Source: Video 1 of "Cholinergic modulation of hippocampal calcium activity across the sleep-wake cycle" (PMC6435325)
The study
The authors image calcium in neurons of the hippocampal CA1 region of freely behaving mice with a head-mounted miniature microscope, record the local field potential at the same time, and test the role of septal acetylcholine input by drugs and chemogenetics.

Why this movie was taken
It is part of the basic description, without drug treatment. It shows one mouse. CA1 neurons express the calcium sensor GCaMP6f (AAV, hSyn promoter; brighter when calcium rises), viewed through a GRIN lens implanted above CA1. Four greyscale panels: A RUN (running faster than 3 cm/s on a linear track), B REST (quiet wakefulness, under 0.5 cm/s), C SWS (slow wave sleep), D REM (rapid eye movement sleep); B to D are from a sleep chamber after the task. Sensor expression extends into dendrites as well as cell bodies. Imaging was at 20 frames per second; the caption gives 20 s. No clock or scale bar is visible in the frames supplied. Whether the panels share one brightness scale, and whether they show raw or baseline-normalised (ΔF/F) fluorescence, is not stated.

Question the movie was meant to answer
How does calcium activity in the same imaged region compare between the four behavioural states?

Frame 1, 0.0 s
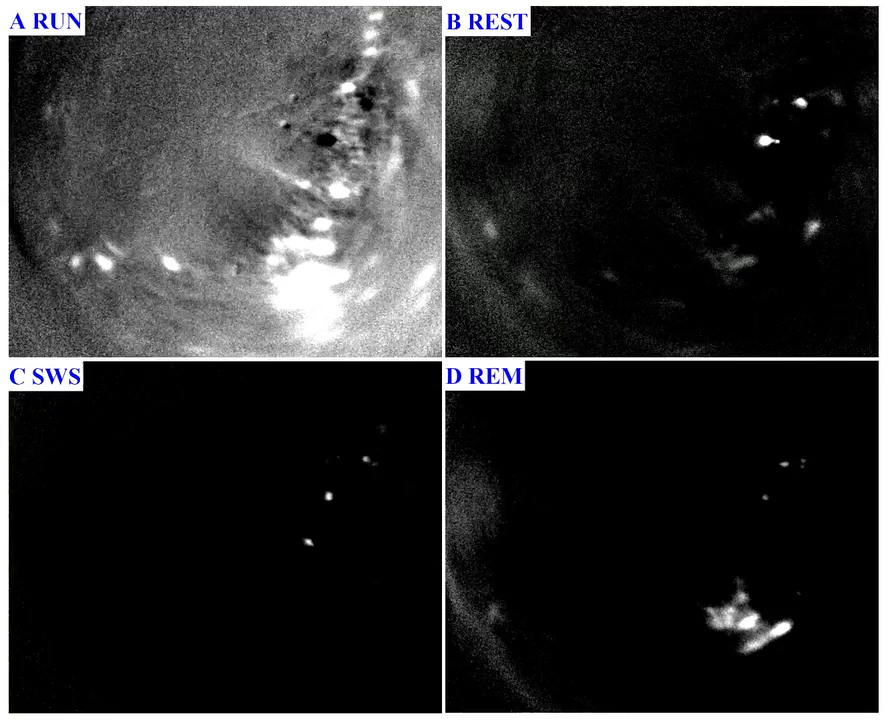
CA1 neurons in this mouse are strongly active during running, while slow wave sleep shows the sparsest signal in this single frame. When a neuron fires, calcium enters mainly through voltage-gated channels and GCaMP6f brightens within about a tenth of a second, then fades over several tenths, so it reports recent spiking, especially bursts. The hSyn promoter labels pyramidal cells and interneurons alike, and out-of-focus dendrites add diffuse signal. In other work, septal acetylcholine and theta rhythm are high in running and REM, whereas slow wave sleep has low acetylcholine and brief sharp-wave ripples. The movie asks whether calcium follows that division.

In RUN, many somata and a large merged cluster are bright over a raised haze, probably neuropil. In REM, a cluster in about the same place is lit, though little else is. REST shows a few bright cells and only a faint patch there; SWS shows about three small spots. Two spots bright in REST and SWS appear to match dark holes in RUN, so those cells may be below baseline while the mouse runs, or image subtraction may produce the holes. Unknown panel scaling means that brightness cannot yet be ranked between states.

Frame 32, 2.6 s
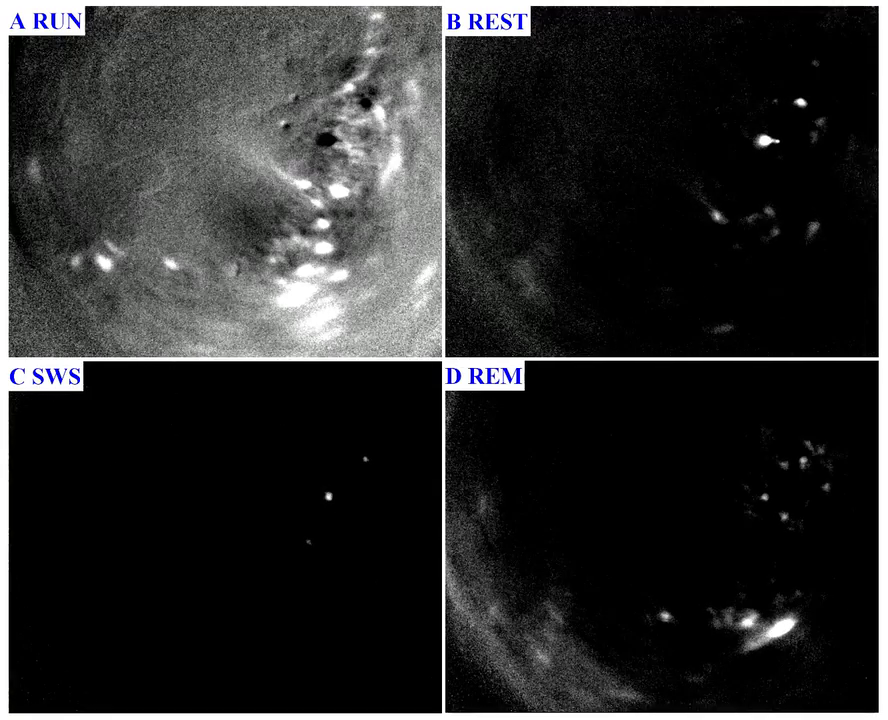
CA1 activity turns over within each state: one set of cells falls quiet as another lights up, except in slow wave sleep, where signals only fade. In RUN, the merged cluster dims steadily and separates into individual bright somata, while an elongated cell on the far side of the dark-hole region brightens. This decline over about two seconds outlasts a single GCaMP6f transient, so firing is probably tapering, or calcium from strong bursts is clearing slowly.

In REST, several cell-sized signals and the diffuse haze fade together within about a second, so a joint event was probably ending as the excerpt began. Several cells then appear, one with a thin dendrite-like process. In REM, part of the cluster dims, its elongated neighbour stays bright, and scattered cells switch on late together with the peripheral haze, suggesting loosely shared recruitment. In SWS, the lower spot nearly vanishes and no new cell appears.

The paired spots stay lit in REST and SWS while other signals come and go, which suggests persistently bright cells or a subtraction effect more than moment-to-moment spiking. The matching RUN holes sit at the black limit of the display, so their constancy says little.

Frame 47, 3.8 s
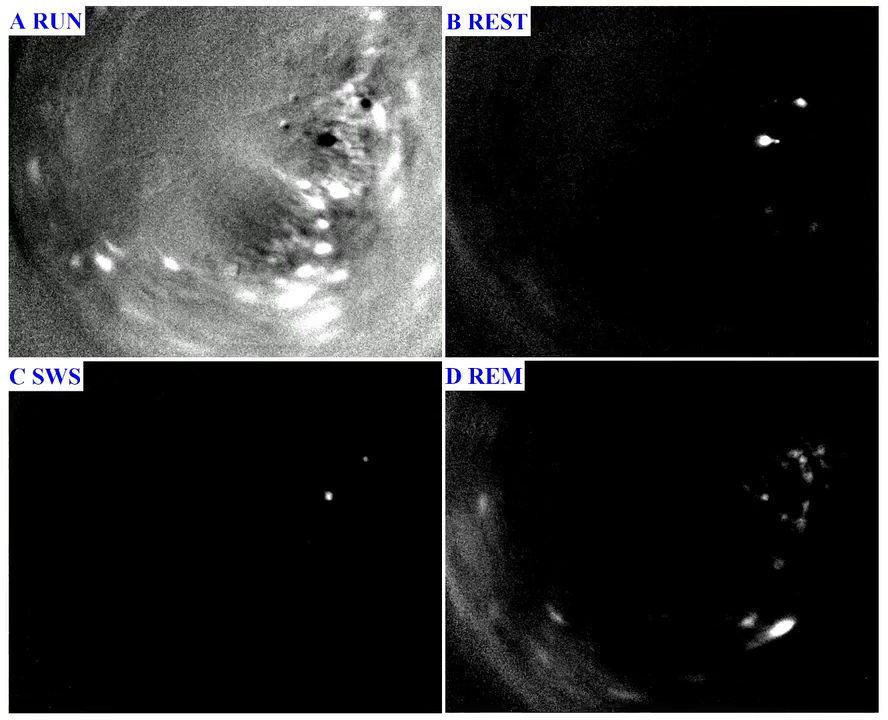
CA1 activity during quiet rest looks like a brief event that has now ended, whereas running and REM keep recruiting cells. In REST, the cell with the dendrite-like process fades within about half a second and its companions follow, leaving the persistent pair and two faint remnants. Such a shared decay fits GCaMP6f clearing after a short burst, possibly a train of sharp-wave ripples: in the study's overall results, calcium rose only with ripple trains and fell with single ripples (PMC6435316). No field potential is shown here.

In RUN, the large cluster stops declining and holds its brightness, so sustained firing is more likely than slow clearance alone. A soma beside the tilted process brightens and stays lit, and another appears at the cluster's edge as the surrounding haze recovers from a dip, probably reflecting neuropil input.

In REM, the group around the paired-spot position peaks near 3.1 s, then narrows to a chain of cells, while a peripheral cell lights up and the elongated one stays bright. SWS loses its faint third spot and recruits no one.

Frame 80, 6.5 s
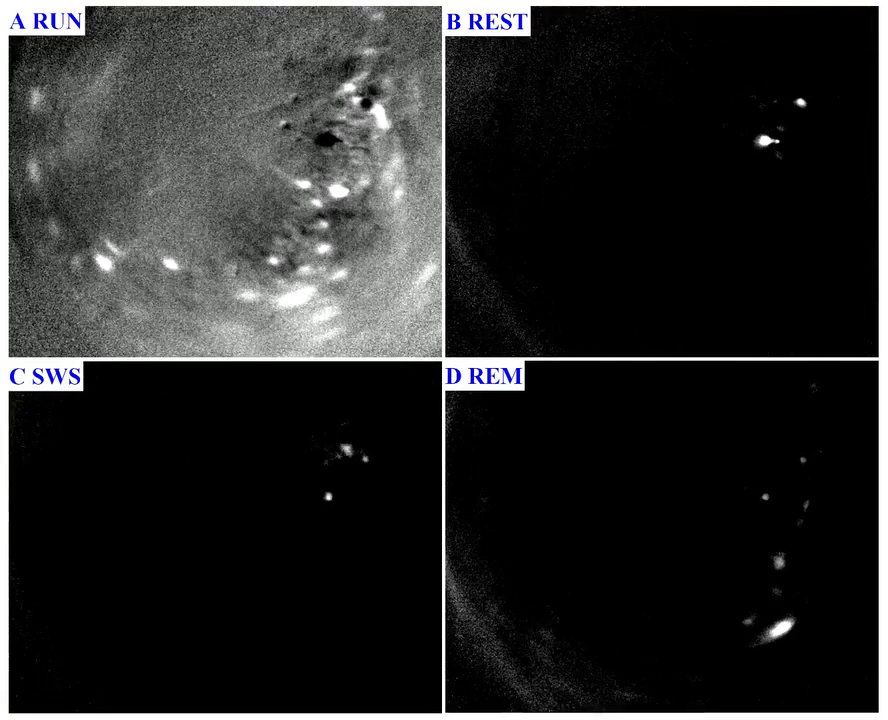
CA1 neurons in slow wave sleep now produce a brief local burst, so the earlier impression that sleep recruits no one holds only for the first few seconds. Between about 5.1 and 5.6 s a soma beside the upper paired spot lights up with a feathery patch around it, probably dendrites or neuropil. The patch fades over the next second, faster than the soma, leaving the soma and faint remnants. This fits a short burst followed by calcium clearance, possibly during a run of sharp-wave ripples.

In REM, the chain of cells and peripheral haze fade while a soma nearer the elongated cell brightens and stays lit. The paired spots remain there too, but they dim by a third to a half as their neighbours quieten, and the upper one roughly doubles during the SWS burst. Active tissue overlapping them therefore seems to add light to a persistently bright core.

In RUN, the large cluster and haze rise together until about 4.7 s, then decline, while a soma at the cluster's edge switches on and holds, suggesting individual drive over shared input. REST shows faint, transient flickers near its pair and, for about a second from 4.8 s, one small cell far from it.

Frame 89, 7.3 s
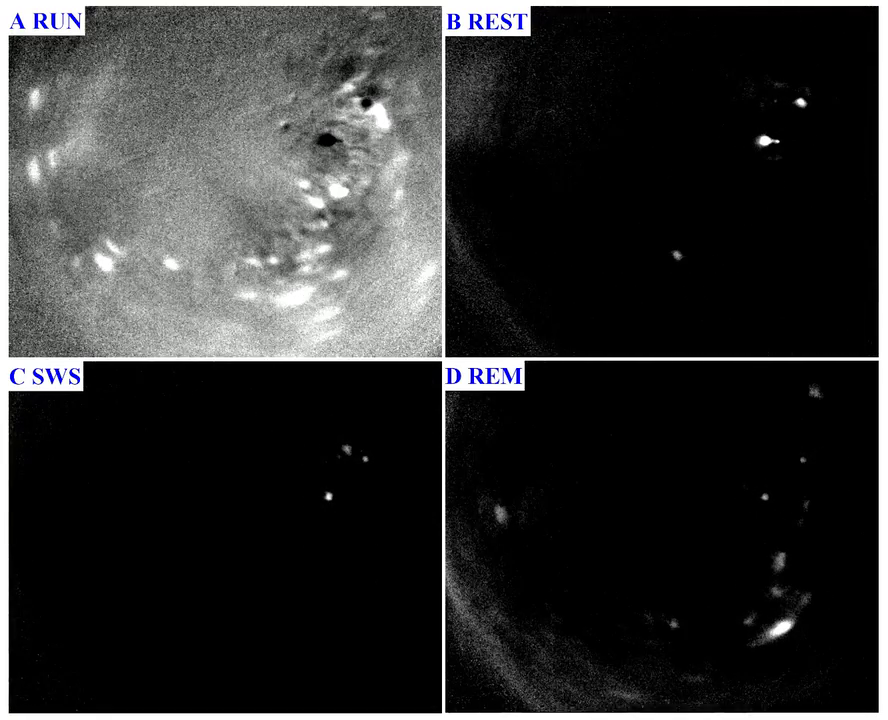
CA1 recruits new cells in running, REM and rest, while slow wave sleep only lets its last burst clear. In REM, several widely separated neurons brighten together over about half a second, including one at the far edge of the field and one between it and the elongated cell, as the peripheral haze rises. This second joint onset strengthens the case for loosely shared drive, though haze could also carry out-of-focus activity.

In RUN, neighbours change independently: beneath the dark holes one soma brightens within about half a second while the one beside it dims. Another soma appears next to the cluster and one at the far edge, perhaps as the mouse's position changes, though position is not shown. The haze dips, then climbs about a quarter above its earlier level, while the large cluster holds.

REST shows a brief arc-like flicker beside its lower persistent spot. As that fades, a single soma far from the pair switches on and a diffuse patch begins to brighten at the opposite edge of the field. One focal cell fits solitary firing more than a population burst, but the patch may carry activity of tissue out of focus. In SWS, the soma from the earlier burst keeps fading without a successor.

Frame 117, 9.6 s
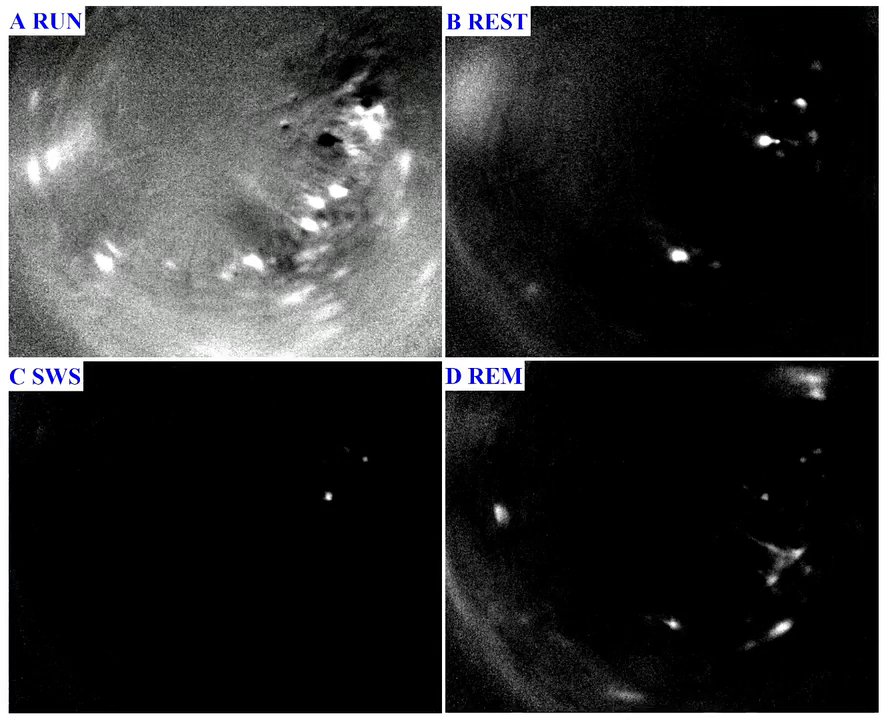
CA1 during rest now recruits more widely, in a staggered sequence. The soma that had just switched on brightens over about a second to near its maximum by 8.0 s with a faint process, probably a dendrite, and stays lit to the end of this interval, suggesting repeated spiking. The diffuse edge patch builds alongside it from the start, small cells near the persistent pair join from about 8.3 s, and a small neighbour of the bright soma appears last, by 9.6 s. This gradual build-up fits poorly with a single sharp-wave ripple, though several events could overlap.

In REM, one soma fades as a branching structure brightens nearby from 8.4 s, probably dendrites of one or several active cells. The far-edge cells stay active and one gains a surrounding patch, while the elongated cell dims.

In RUN, a pair of somata at the far edge becomes one of the brightest signals, with a diffuse streak beside it, and the cells next to the upper dark hole brighten too. A soma beside the cluster switches on by 8.0 s and holds, a thin process appears above another, and part of the cluster weakens. An adjacent area darkens, perhaps reduced neuropil input. SWS recruits no new cell; its burst soma has nearly cleared.

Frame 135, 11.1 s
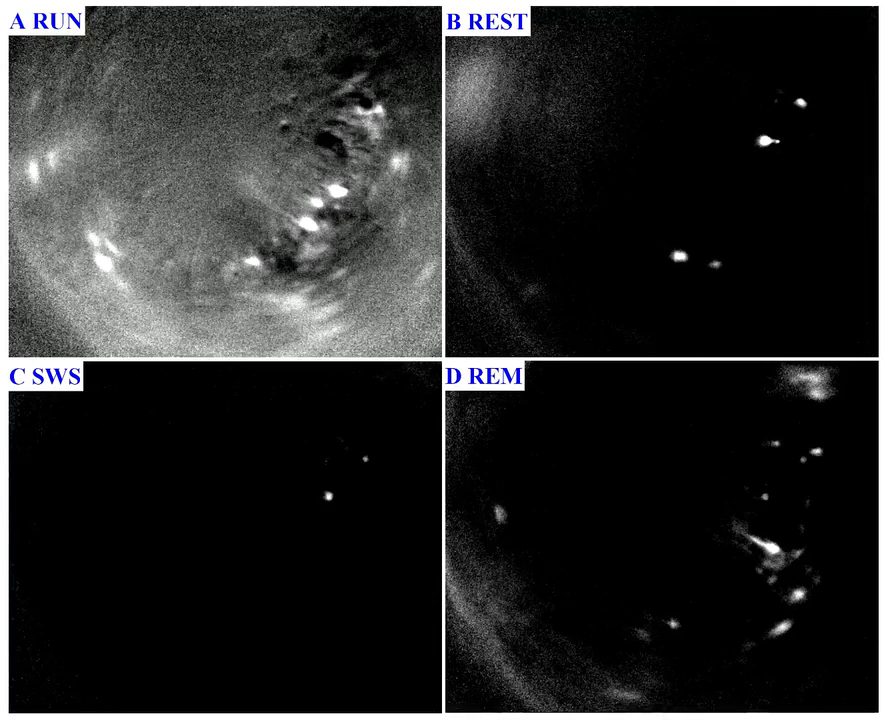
CA1 in REM hands activity to a new group of neighbours, while running loses shared background signal but keeps individual cells active. In REM, the branching structure fades as a soma with a thick tapering process brightens from about 10.1 s, calcium apparently filling the cell body and a proximal dendrite. Another soma lights beside the elongated cell by 10.3-10.6 s, and two cells above the paired spots follow, as the far-side soma dims. This staggered sequence looks more like local turnover than the earlier joint onsets.

In RUN, the haze declines after 9.8 s and the large cluster shrinks, yet three nearby somata hold most of their brightness, so their firing is probably sustained independently of neuropil input. A soma also joins the distant active pair by 10.8 s.

In REST, the small cells near the persistent pair clear. The sharply lit soma has stayed bright for more than three seconds but has begun a slow fade, down about a fifth since 9.6 s, while its small neighbour peaks near 10.5 s and then weakens. So slow a fade suggests spiking that tapers rather than one ripple-length burst. SWS recruits no clear new soma.

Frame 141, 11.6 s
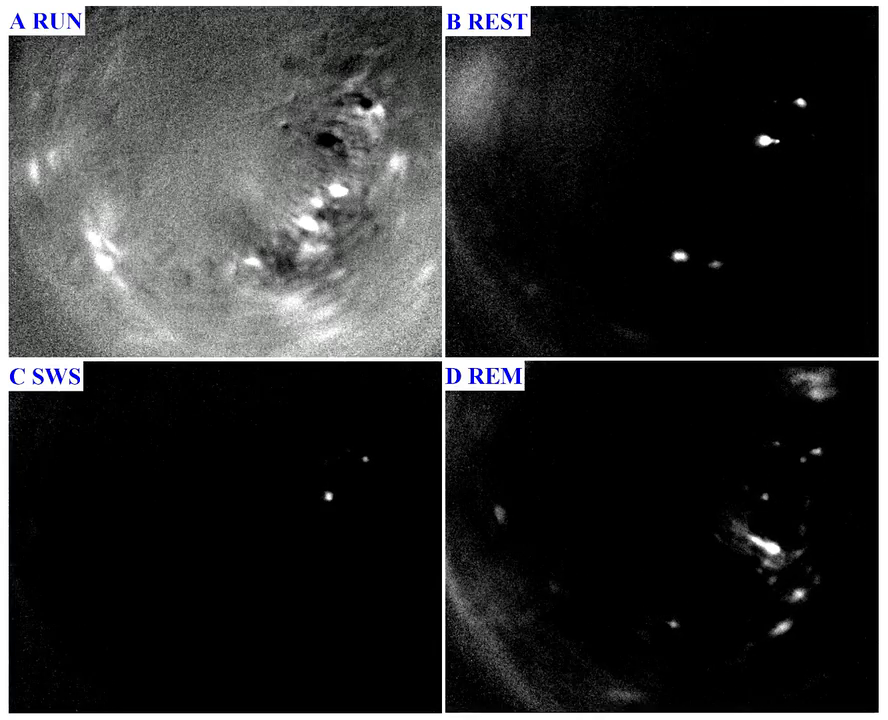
CA1 in REM concentrates its activity in one neighbourhood while cells elsewhere fall quiet. The soma with the tapering process brightens further, and fine branches and a diffuse patch strengthen around its far end. Continued spiking probably keeps calcium high in its proximal dendrite, although overlapping dendrites of neighbours could add signal. Meanwhile a distant soma dims, its faint companion disappears, and one of the cells above the paired spots fades, as expected for calcium clearing after firing stops. The elongated cell and its neighbour dim slightly.

This REM soma lies close to the position of one of the sustained RUN somata, judged against the paired spots and dark holes, so the same neuron may be active in both states, but overlap alone cannot prove identity.

In RUN, the haze recovers by 11.6 s while those three somata stay bright, again suggesting that they fire independently of the shared background. The soma beside the darkened area weakens. REST and SWS barely change; the sharply lit REST soma continues its slow fade, consistent with tapering spiking.

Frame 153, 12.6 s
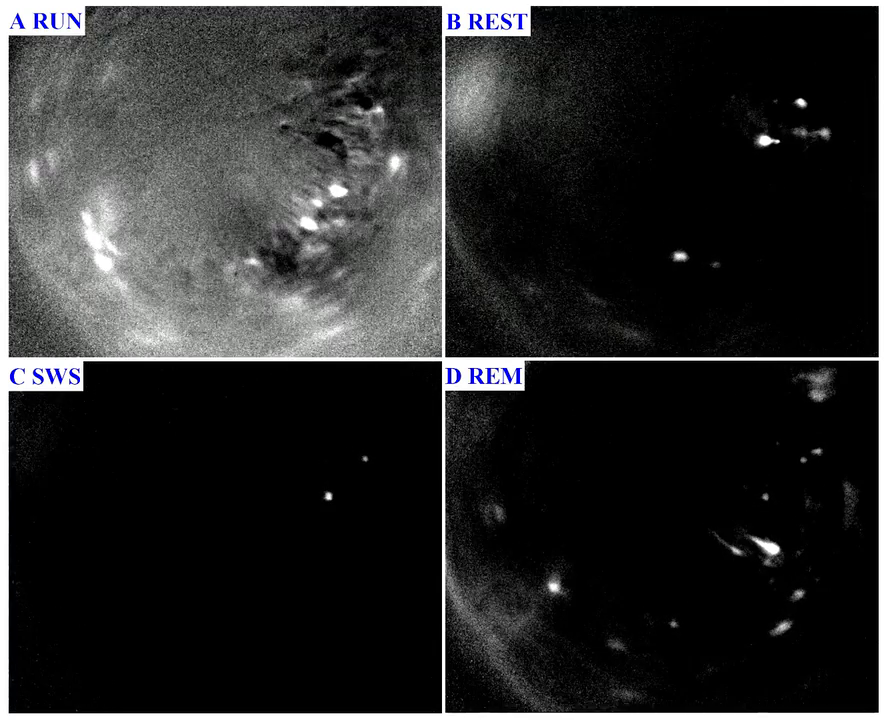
CA1 in REM recruits far from its active neighbourhood again. A distant soma that was barely visible brightens steadily from 11.9 s to become one of the strongest signals, so it is probably firing repeatedly. A fainter cell and a diffuse edge patch appear later. Meanwhile the haze around the tapering process clears, leaving a second thin process running separately beside it. This favours my earlier alternative that a neighbouring cell added to the signal there. The elongated cell keeps dimming slowly, its neighbour dims faster, and one cell above the paired spots disappears.

In REST, a small linked group beside the persistent pair lights up between 12.1 and 12.6 s, probably cells or dendrites active together, as the sharply lit soma's small neighbour fades. That soma itself is still lit but has lost about another fifth of its brightness.

In RUN, the haze falls after about 12.1 s, yet the distant group stays bright and the three sustained somata hold, again pointing to cell-specific drive. SWS recruits no new soma, so nothing follows its earlier burst.

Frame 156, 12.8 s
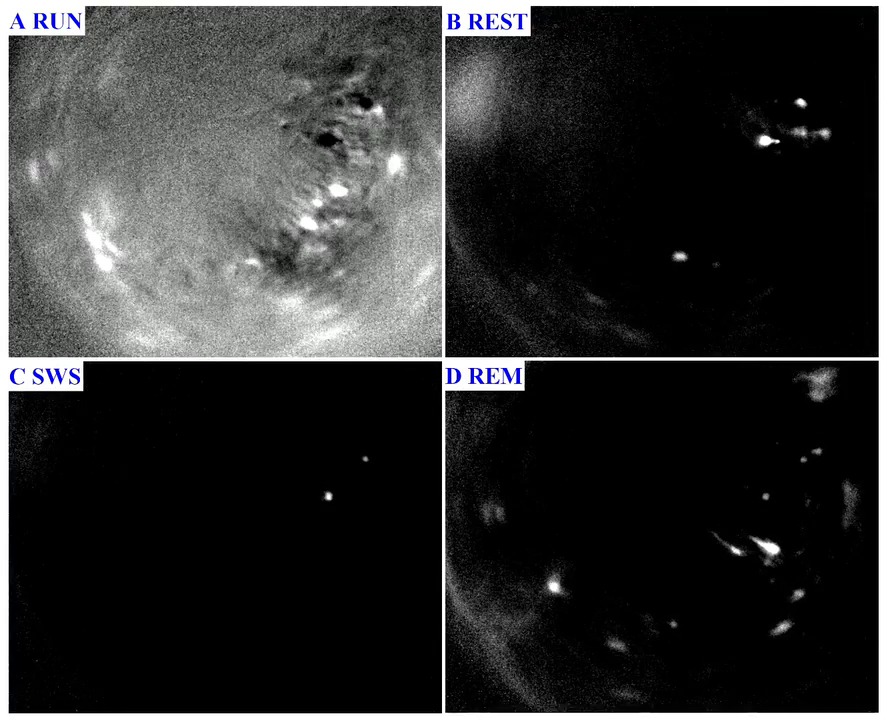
CA1's shared background recovers during running while its strongly active neurons barely change. In RUN, the haze rises again within about 0.2 s, and the dark streaks around the holes fill in, leaving two compact, rounded holes. The three sustained somata keep their position and brightness, so sideways tissue movement is unlikely. Returning neuropil signal is one explanation, though a slight focus shift as the mouse runs could also change the haze this quickly. The cell beside the holes also looks brighter, but part of that gain may be added haze. The hole cores stay at the black limit of the display, so they cannot show whether returning haze reaches them, and this change does not separate silenced cells from a subtraction effect.

In REST, the linked group beside the persistent pair strengthens further, so its activity has not yet ended, while the sharply lit soma dims. In REM, the fainter late-recruited cell brightens, while the strong distant soma and the cell with the tapering process hold. SWS is unchanged.

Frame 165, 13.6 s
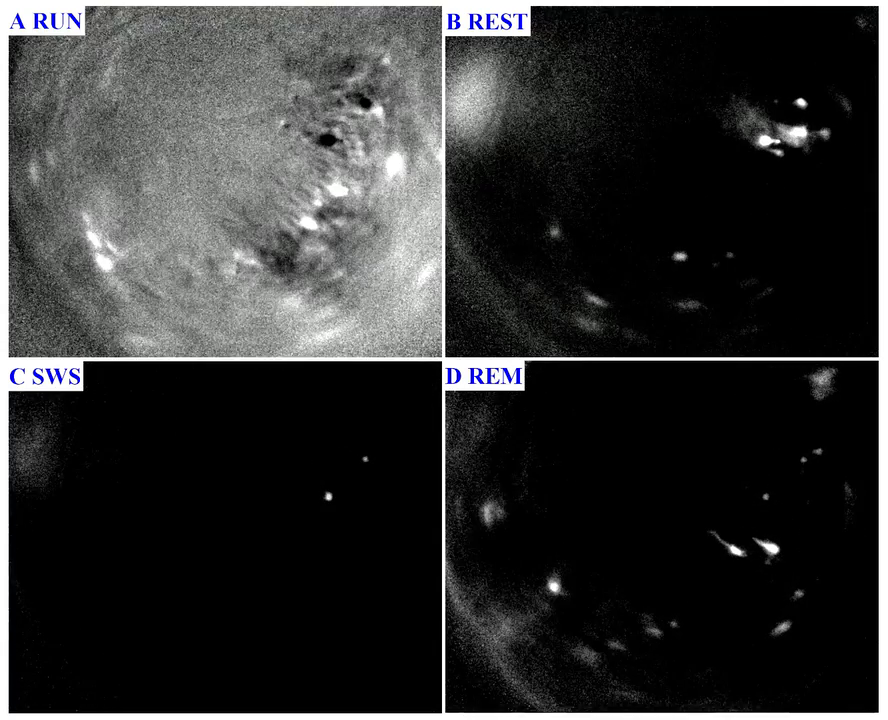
CA1 in quiet rest now recruits cells across much of the field, its broadest event so far. Between 12.8 and 13.6 s the linked group beside the persistent pair brightens steeply, a feathery patch spreads around it, and several distant somata appear, mostly after 13.1 s, along with the edge patch. Cells this far apart rising within about half a second suggest shared drive. A train of sharp-wave ripples is a candidate, since the study reports calcium rising with trains but not single ripples (PMC6435316), though no field potential is shown. The soma that was already sharply lit does not join: it goes on dimming through the event, so it is probably driven separately.

In REM, the cell with the second thin process brightens from soma into process as the thicker one thins, supporting two separate neurons there. Among the distant cells, the late-recruited one fades as its neighbours light up, again local turnover.

In RUN, the two large neighbouring somata hold while the small one between them and part of the distant cluster dim. SWS gains only a faint edge patch, roughly where REST has one, probably out-of-focus tissue, and no new soma.

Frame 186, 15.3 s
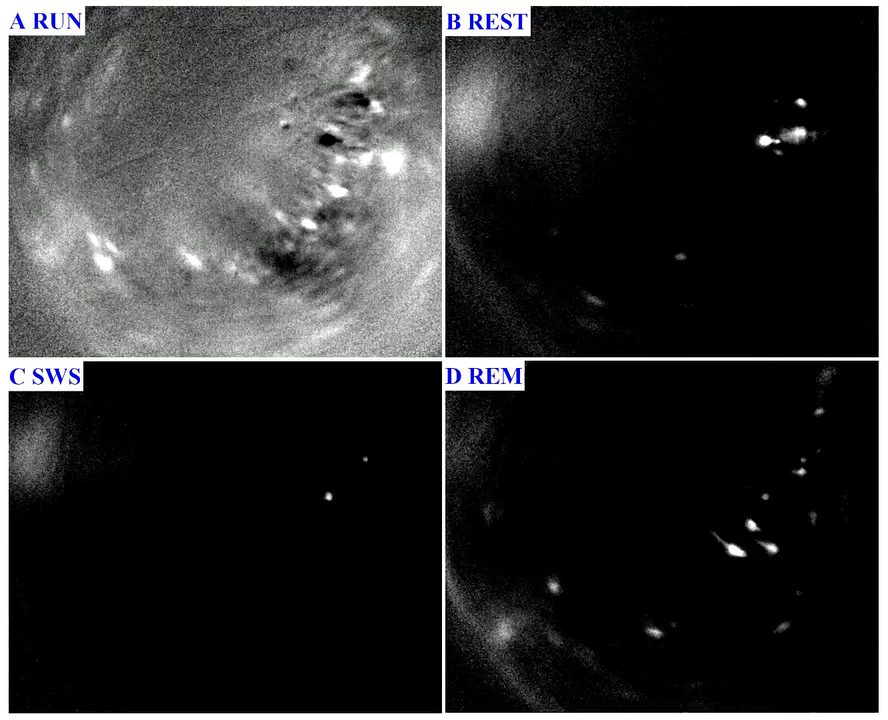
CA1 during running now recruits cells in several places nearly together, a pattern I had associated mainly with REM and rest. Little changes in RUN until about 14.7 s. Then an isolated soma switches on between the distant group and the darkened area, while others brighten beside the sustained somata and around the holes. The central haze falls as this happens, so a general rise in background cannot explain these onsets. Shared drive, perhaps linked to the mouse's changing position, is possible, but coincidence is too.

In REST, the broad event winds down: distant somata fade mostly after 14.4 s, and the feathery patch clears by 15.0 s, although the linked group beside the pair keeps about two thirds of its peak brightness. The sharply lit soma nears the end of its long fade without a fresh rise, so its firing bout is probably ending.

In REM, a soma lights up beside the two process-bearing cells from about 14.1 s and another beside the upper paired spot, while the elongated cell and strong distant soma dim, continuing the turnover. SWS gains no soma; only its diffuse edge patch strengthens, perhaps from out-of-focus activity.

